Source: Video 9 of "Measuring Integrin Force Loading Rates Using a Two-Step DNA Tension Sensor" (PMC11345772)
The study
The authors build a DNA probe carrying an RGD peptide that integrins bind. It gives one fluorescence signal when a hairpin opens (above 4.7 pN) and another when the duplex shears irreversibly (above 47 pN). They image single probes under living NIH-3T3 mouse fibroblasts to study how integrin force builds up.

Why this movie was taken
It is one of a set showing detected shearing events for individual cells. The grey image is reflection interference contrast microscopy (RICM), which shows the cell's contact with the probe-coated glass; no fluorescence is displayed. Red circles are software overlays placed where automated analysis found a probe that opened and then sheared, each appearing at the frame of shearing. Printed labels give the frame number and running event count. Axes appear to be pixels. Cells had about 25 min to attach before imaging. Stated imaging rate is 0.1 Hz (one image per 10 s); no clock or scale bar is shown.

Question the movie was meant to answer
Where, relative to the cell, and when are probe-shearing events detected?

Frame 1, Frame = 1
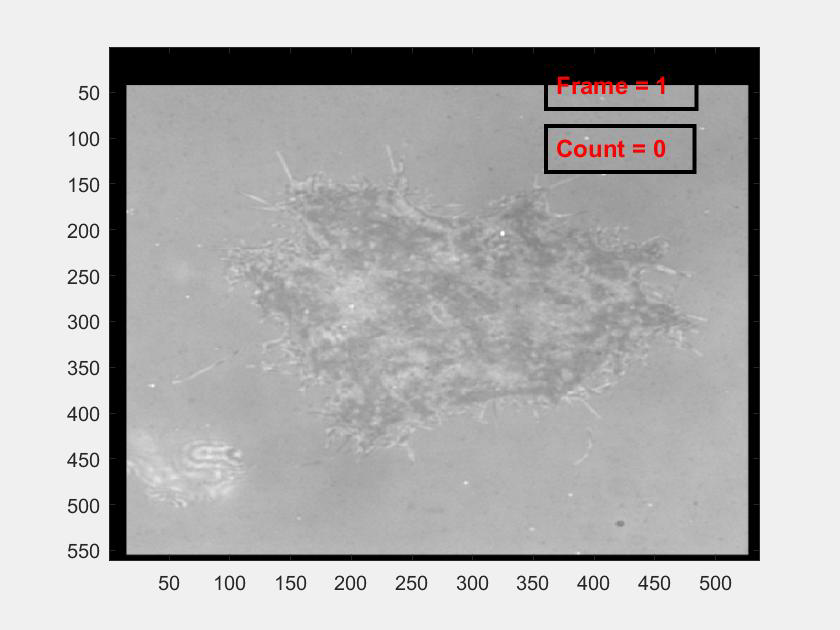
This NIH-3T3 fibroblast holds the glass through integrins, transmembrane receptors that bind the RGD peptide on the DNA probes. Inside the cell, talin and other adaptor proteins couple integrins to actin, so retrograde actin flow and myosin II contraction pull on each bound probe. A probe's hairpin opens above 4.7 pN, and its duplex shears irreversibly above 47 pN. The experiment asks where and when single integrin linkages climb from the first force to the second, and the delay between the two steps gives a loading rate.

About 25 minutes after attaching, the cell is already well spread and anchored. Contrast here comes from interference, and the broad dark patches under the body and lobes show membrane lying close to the glass, interspersed with paler areas where it probably sits higher. Several lobes separated by concave edges suggest tension between anchored corners. Thin processes fringe the margin; one still image cannot separate advancing filopodia from retraction fibres. A neighbouring cell, or part of one, shows curved interference fringes, so its membrane slopes away from the surface and it is less flattened.

The count is zero, meaning no open-then-shear event has been scored yet. Integrins may already be bearing force, since open hairpins and earlier ruptures are not displayed.

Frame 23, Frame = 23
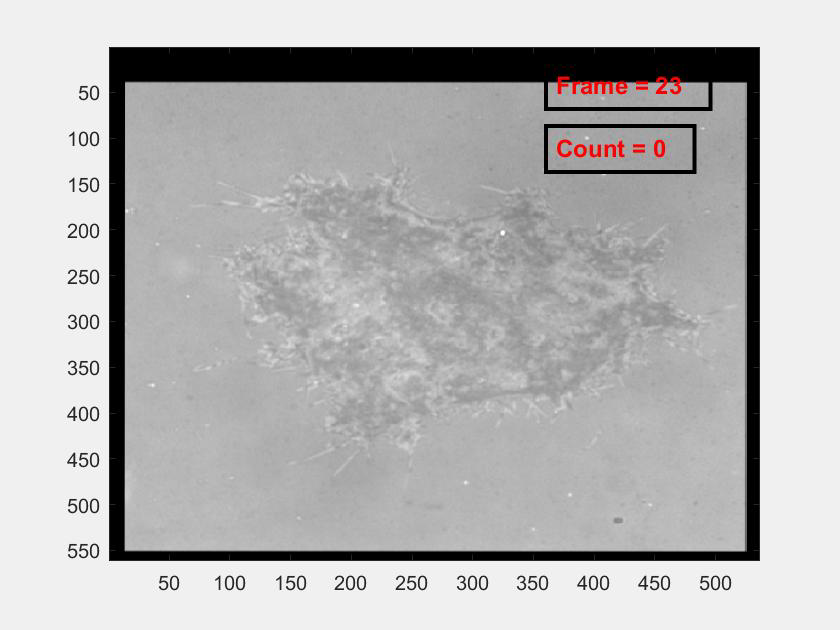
The fibroblast keeps its overall grip while remodelling its edge, over roughly 3.7 minutes at the stated rate. Its broad footprint and main corners persist, but thin processes move and turn over. The upright one on the upper lobe farthest from the pointed corner leans over step by step and then goes, while others reach sideways from that lobe. The upright one on the next lobe fades to a faint trace along the same line. Long new processes project from the lower lobe into previously empty ground. These outward-growing ones look like filopodia, probably driven by actin polymerisation, rather than retraction fibres, and the leaning one resembles the sweeping described for filopodia in other cells (PMC8960877). The dark close-contact patches under the body also rearrange, so the membrane-to-glass gap fluctuates while the cell stays anchored.

The neighbour's weakly flattened contact region shifts away and has almost left the field after about 2.5 minutes, consistent with a more mobile, less firmly attached cell.

The count remains zero. Integrins and actomyosin could already be pulling on probes, but no linkage has been scored as passing through both steps. Edge remodelling alone therefore does not guarantee a detected shear; bonds may release first, or hold below the shearing threshold.

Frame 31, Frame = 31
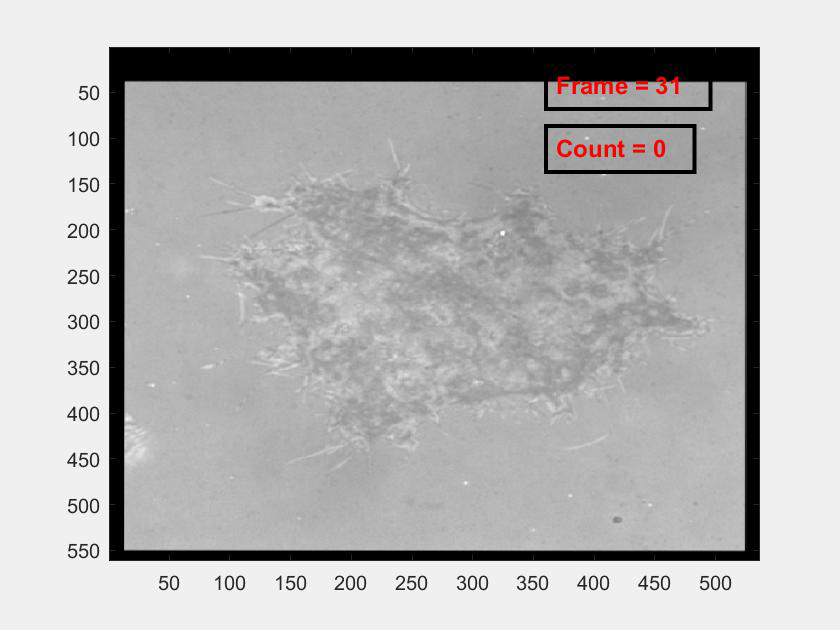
The fibroblast keeps probing the glass around its margin while its body stays anchored. Over about 80 seconds the footprint and corners hold, but individual processes follow different courses. A thin upright process on the upper lobe turns from faint to strong within about 20 seconds, along the line where one stood earlier, so an existing filopodium settling closer to the glass explains this better than regrowth. Another extends outward from the side lobe at the far end from the pointed corner, onto bare ground, and one rises late from the opposite upper corner. Meanwhile a process on the lower lobe shortens, and the long one at the pointed corner is lost within about 20 seconds. Extension into bare ground supports filopodia, probably powered by actin assembly at their tips, with retrograde flow drawing others back. An isolated streak beyond the lower margin may be the distal part of a process whose base arches above the glass, out of RICM contrast.

Near the border of the field, a textured patch grows and shrinks repeatedly, probably another cell's edge touching down intermittently.

The count is still zero, so this probing and pulling back has yielded no scored open-then-shear event. Filopodial integrins may be forming bonds that are too brief or too weakly loaded to shear the duplex, but the movie cannot show this.

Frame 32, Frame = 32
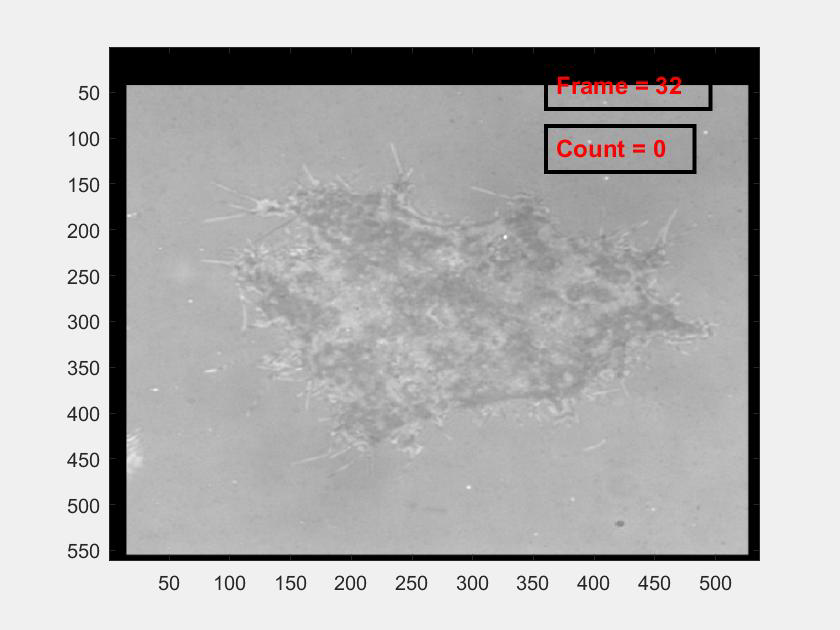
The fibroblast keeps its anchorage while its fine processes change within a single 10-second interval. The whole image shifts slightly, with specks on the glass moving along with the cell, so this is not migration. The thin process reaching sideways from the lobe at the middle of the upper margin turns bright. It was already there a frame earlier as a faint dark line on the same path, and bright a minute before. Such a switch in interference contrast means its height above the glass changed by a small amount, so a filopodium is probably dipping and lifting rather than growing anew.

The isolated streak beyond the lower margin loses roughly half its length, mostly from one end, and still has no visible link to the cell. A process tilting off the glass would explain this, but so would a loose fibre, so its attachment to this cell remains unproven. The neighbouring patch at the border shrinks again.

The count stays at zero. The dark close-contact zones largely persist, so the cell maintains adhesion without any scored open-then-shear event.

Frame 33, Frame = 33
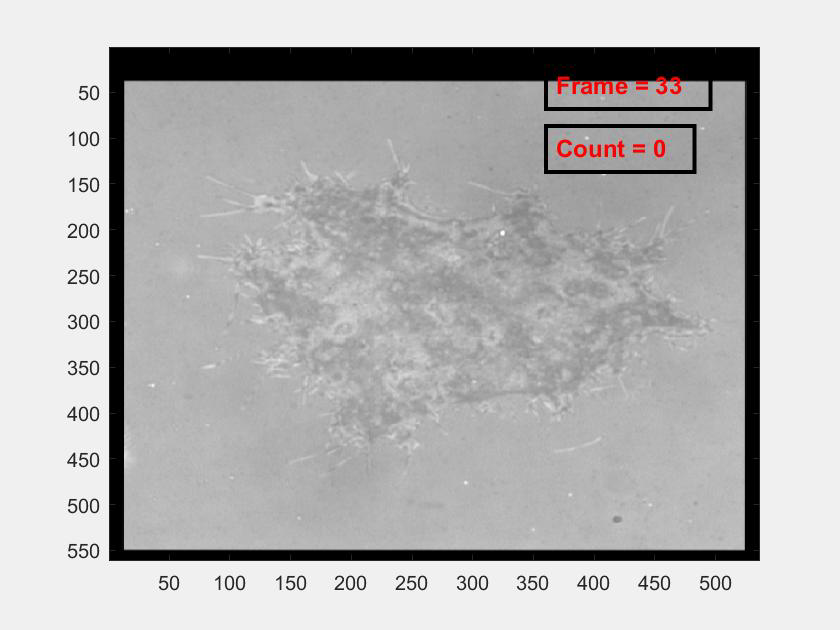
The fibroblast holds its footprint and corners over these 10 seconds, and only its finest processes change. Specks on the glass and the cell shift together again, so the cell itself is not moving.

The isolated streak beyond the lower margin regains about the length it had just lost, at the end where it had shortened, while its opposite end stays put. A slender, flexible object pivoting in and out of RICM range explains this better than actin disassembly followed by regrowth along the same line. That fits a filopodium tip touching down, but a tethered fibre would behave the same way, and no link to the cell is visible.

The sideways process on the middle upper lobe persists, so it was more than a momentary flicker. The neighbour's patch at the border has almost gone.

The count remains zero. About 5.5 minutes in at the stated rate, neither the stable close contacts nor the mobile edge has produced a scored open-then-shear event.

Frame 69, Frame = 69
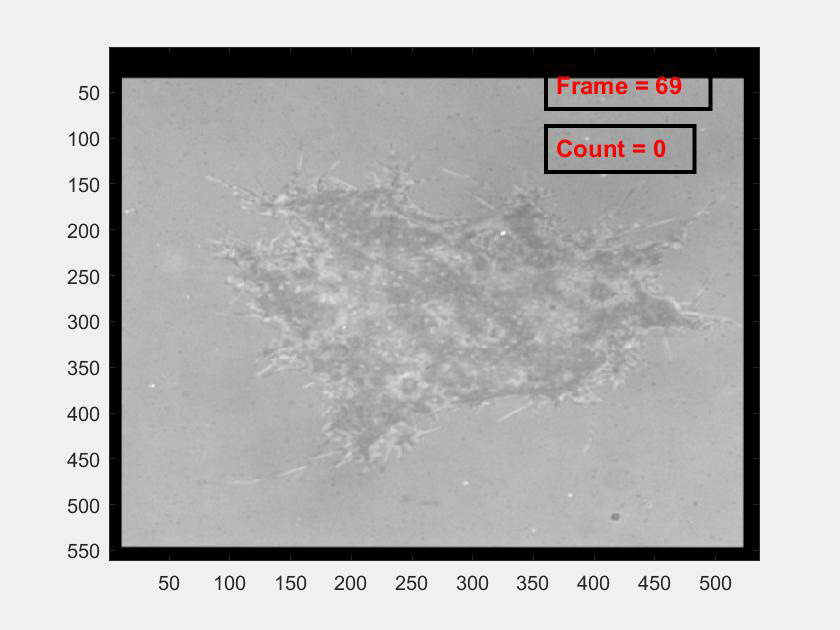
The fibroblast pushes its lower lobe further onto bare glass, one corner exploring while the rest of the footprint stays anchored. Over about 6 minutes the lobe's ragged edge moves slightly outward relative to specks on the glass. From it a process lengthens in stages to several times its starting reach, becoming broken and beaded. That fits a long filopodium built by actin assembly, with only parts close to the glass, though membrane settling into RICM range could add to the apparent growth.

Other processes are less lasting: the side lobe's reaches its longest midway, then withdraws, while the opposite upper corner extends long ones late. A ring near the lower lobe's base suggests a local change in membrane height, perhaps a vesicle.

The isolated streak swings steeper and shrinks, supporting a flexible object, but still not showing whose it is.

The count remains zero. Integrins may hold these contacts below 47 pN or release early, although single-probe detection could also miss events.

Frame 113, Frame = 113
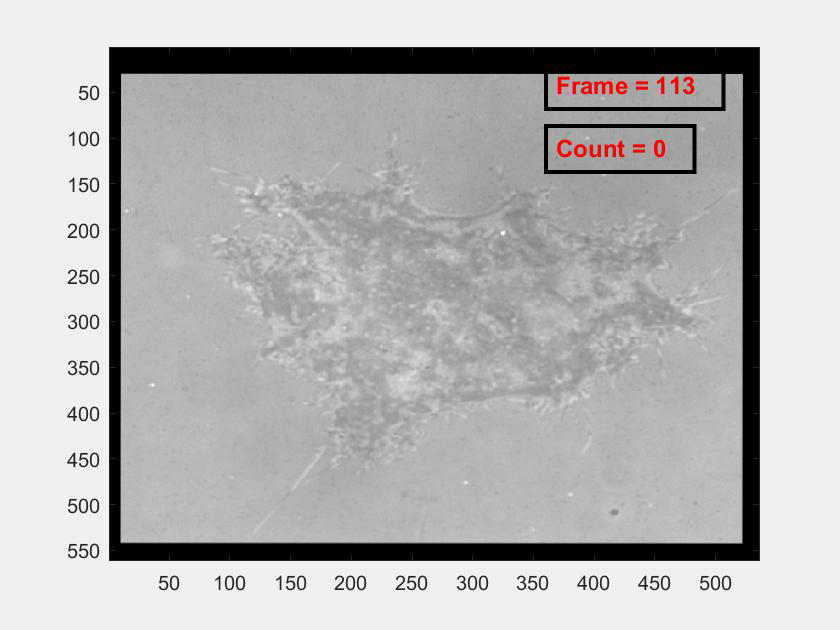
The fibroblast hands over from one long probe to another while keeping its grip, over roughly 7 minutes. In the first minute the lower lobe's long beaded process swings sideways. A second, straight process appears at a steeper angle from nearly the same base, and for a few images both are visible, crossing at a bend. The older one's distal part then looks detached, swings further and vanishes, as expected if it lifted off the glass. Because the two coexist, the new process is not simply the old one swung round. It lengthens in stages to well over half again its early length, which over bare ground fits a filopodium extended by actin assembly at its tip. Sweeping of this kind is known from filopodia of other cells (PMC8960877).

The upper lobes and the flank opposite the pointed corner creep slightly outward relative to specks on the glass, while the concave edge between the upper lobes stays smooth, consistent with contractile tension between anchored corners. The lobe at the far end from the pointed corner keeps a dense, ragged fringe. The ring near the lower lobe's base blurs into a pale patch, so the membrane there still seems raised but no longer forms a defined ring.

The count remains zero at about 19 minutes: continued spreading and probable tension have still produced no scored open-then-shear event.

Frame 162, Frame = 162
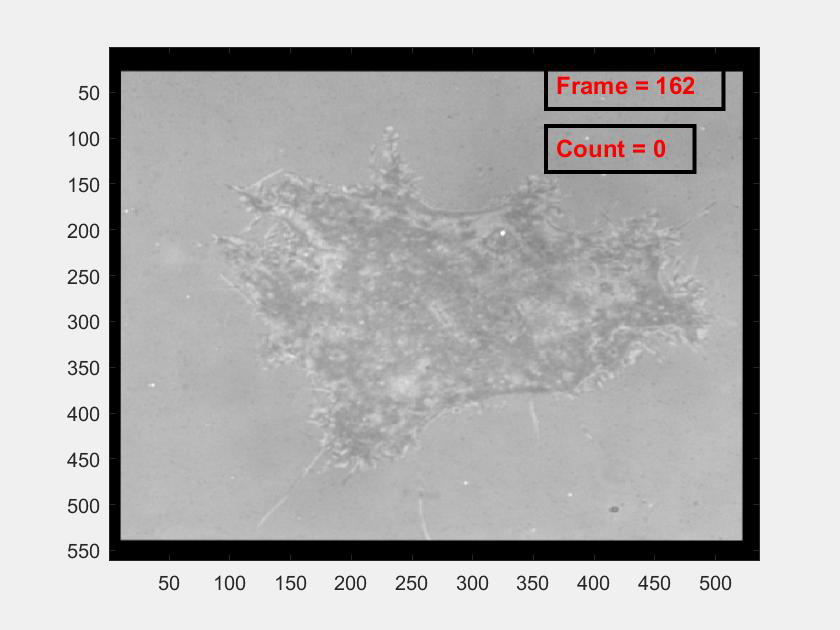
The fibroblast pulls its lower margin taut while pushing out elsewhere, over roughly 8 minutes. Between the lower lobe and the pointed corner, the fringe of short processes thins and the edge draws slightly inward into a smooth, dark-bordered arc. That shape suggests cortical actomyosin tension between two anchored corners, perhaps a peripheral actin bundle. Meanwhile the pointed corner loses its straight spikes and broadens toward the lobe next to it, and the middle upper lobe gains a stouter projection. Pale areas under the body shrink, so more membrane probably settles close to the glass.

Beyond the lower lobe, a long thin process, at first only a faint distal stretch, swings through different angles and at times can be followed back to the lobe's edge. This strengthens the idea that some isolated streaks are distal parts of arched filopodia, though not for the original streak, which only fades and faintly returns.

The count remains zero near 27 minutes: apparent edge tension need not mean shear-level force on individual probes.

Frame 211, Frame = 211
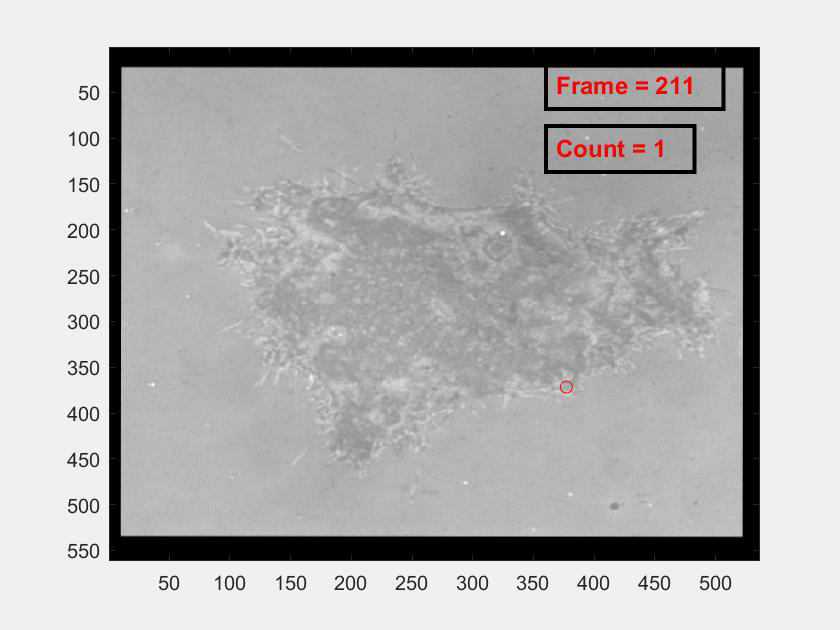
The fibroblast yields its first scored open-then-shear event, at the edge between the lower lobe and the pointed corner, at frame 209 (just under 35 minutes at the stated rate). Here an integrin linkage probably carried a probe past 4.7 pN and then 47 pN, with actin flow or myosin pulling through talin. The overlay gives the shear's place and time, not the delay since the hairpin opened.

The local edge had changed first. Over roughly the four minutes before the event, the smooth, dark-bordered arc turns ragged, sprouts short processes and moves slightly outward relative to specks on the glass. New adhesions in this protruding margin, loaded by retrograde flow, could explain the event, but one event cannot separate that from tension in the former arc, or from a detection error.

Meanwhile the lower lobe's long process shortens and is gone within about a minute, and a short new one grows from nearly the same place soon after. The swinging process nearby can be followed back to the lobe in several images before fragmenting, strengthening its identification as an arched filopodium. No event is scored on either.

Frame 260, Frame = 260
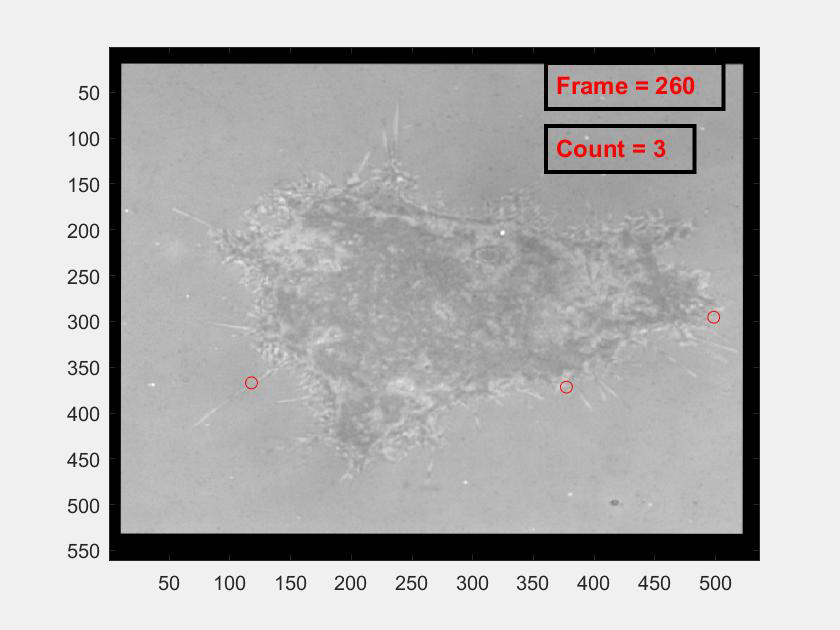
The fibroblast's integrins yield two more scored open-then-shear events, again at its periphery. One appears at the pointed corner's tip at frame 237 (about 39 minutes at the stated rate). The other appears at frame 250 (about 41.5 minutes), beyond the opposite flank, outside the main footprint but on a thin process. That process grows out from the flank, its tip reaches the site about two minutes before the shear and passes beyond it, and it still crosses the site at the end. A filopodial integrin could therefore have sheared the probe as retrograde flow pulled on it, which tempers my earlier suggestion that filopodial bonds might be too brief or weakly loaded. Whole filopodia pulled only 3-5 pN on beads in HeLa cells (PMC6689027), although traction of tens of piconewtons is also described (PMC8960877), so such a shear would be at the strong end. A detection error remains possible.

Near the first event, straight processes sprout and fan outward, and similar ones later extend from the pointed corner. This probably reflects local actin assembly, but near the first site it mostly follows the shear, so it cannot have caused it. Meanwhile the middle upper lobe shortens and the concave edge beside it straightens, consistent with redistributed contractile tension. No event is scored there, or under the broad close-contact body.

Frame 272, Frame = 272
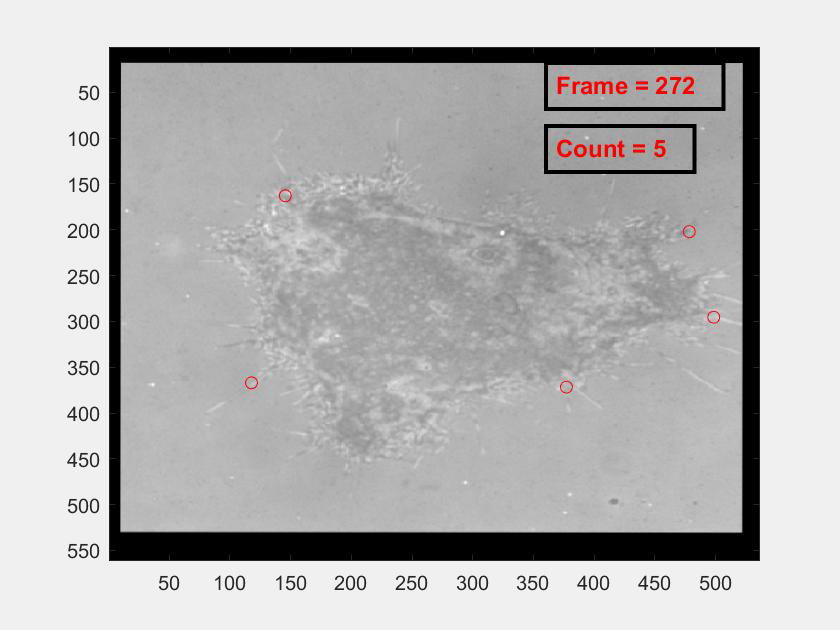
The fibroblast's integrins yield two more scored open-then-shear events in under two minutes, again at its rim. One falls in the ragged fringe of the upper lobe opposite the pointed corner, at frame 261 (about 43 minutes at the stated rate). The other falls at the tip of the lobe next to the pointed corner, at frame 269 (just under 45 minutes). Neither edge visibly collapses, consistent with single linkages failing while neighbouring adhesions hold. All five events are now peripheral, where new adhesions probably meet fast actin flow. Five is few, though, and missed or false detections could skew the pattern.

The lower lobe meanwhile probes briefly: thin processes extend sideways and outward, most outward ones withdraw within about a minute, and the sideways one shortens last. This fits filopodial extension followed by retraction, but no event is scored there. Beyond the flank, the process at the third site still crosses it; its middle stretch dims and brightens while its distal part stays bright, consistent with small changes in height. Late on, broken streaks swing about beyond the upper lobe, one chain starting close to its margin, probably another arched filopodium. The pointed corner's processes reach further.

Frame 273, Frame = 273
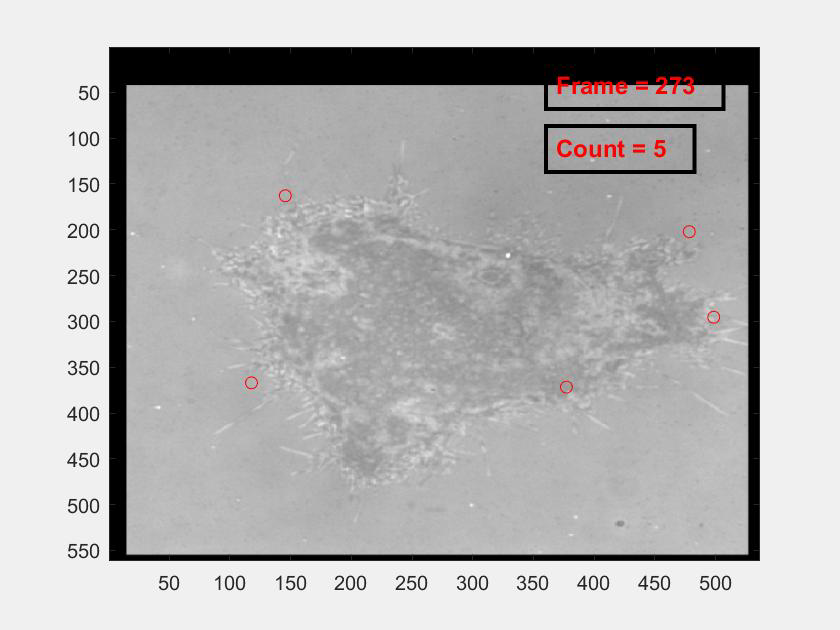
The fibroblast's integrins keep their hold on the glass over these 10 seconds, and no further open-then-shear event is scored: the count stays at five. The cell and specks on the glass jump together, so the fibroblast has neither migrated nor lost adhesion. The jump returns the field to its placement at the start, undoing the gradual shift that had kept the glass still, so this one image has probably lost its drift alignment. The overlays do not follow. The first-event circle now lies inside the footprint, while the circles on the upper lobe and on the lobe next to the pointed corner lie outside their margins, so in this image they no longer mark where the shears occurred relative to the cell.

The field stayed steady at each of the five marked events, so this lapse does not undermine their peripheral positions or the alignment of the third with a filopodium.

Allowing for the jump, the dark close-contact areas and corners persist. Slender processes along the flank and at the pointed corner vary slightly, probably through filopodial movement into or out of RICM range, since one interval is too short to infer sustained growth.

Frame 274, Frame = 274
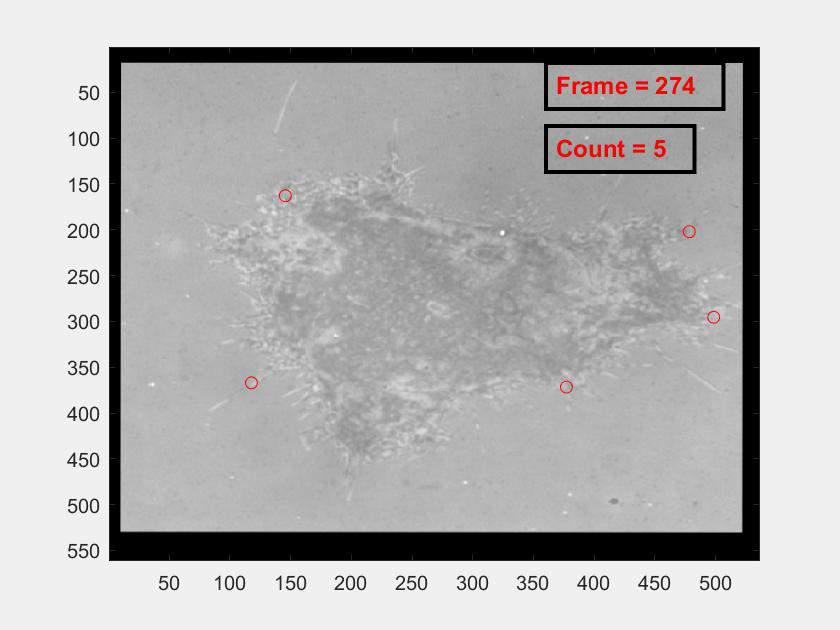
The fibroblast keeps its anchorage over these 10 seconds and scores no new open-then-shear event, while several fine processes change at once. The cell and specks on the glass jump back together, so the mismatch lasted a single image. Four circles again lie at or close to the margin, and the third lines up with the process beyond the flank, as it did when that shear was marked. This fits a filopodial integrin as the source, though it does not prove it.

Beyond the upper lobe opposite the pointed corner, a long isolated streak replaces a faint trace, spanning about a tenth of the cell's length. That is probably too fast for actin assembly alone, so an arched filopodium settling within RICM range fits better. No link to the lobe is visible now, but 20 seconds earlier broken pieces ran from close to the lobe's margin.

Meanwhile, the straight process beside the first event nearly vanishes, and some at the pointed corner fade, consistent with lifting or retraction. The dark close-contact zones persist, so adhesion outlasts these fleeting contacts.

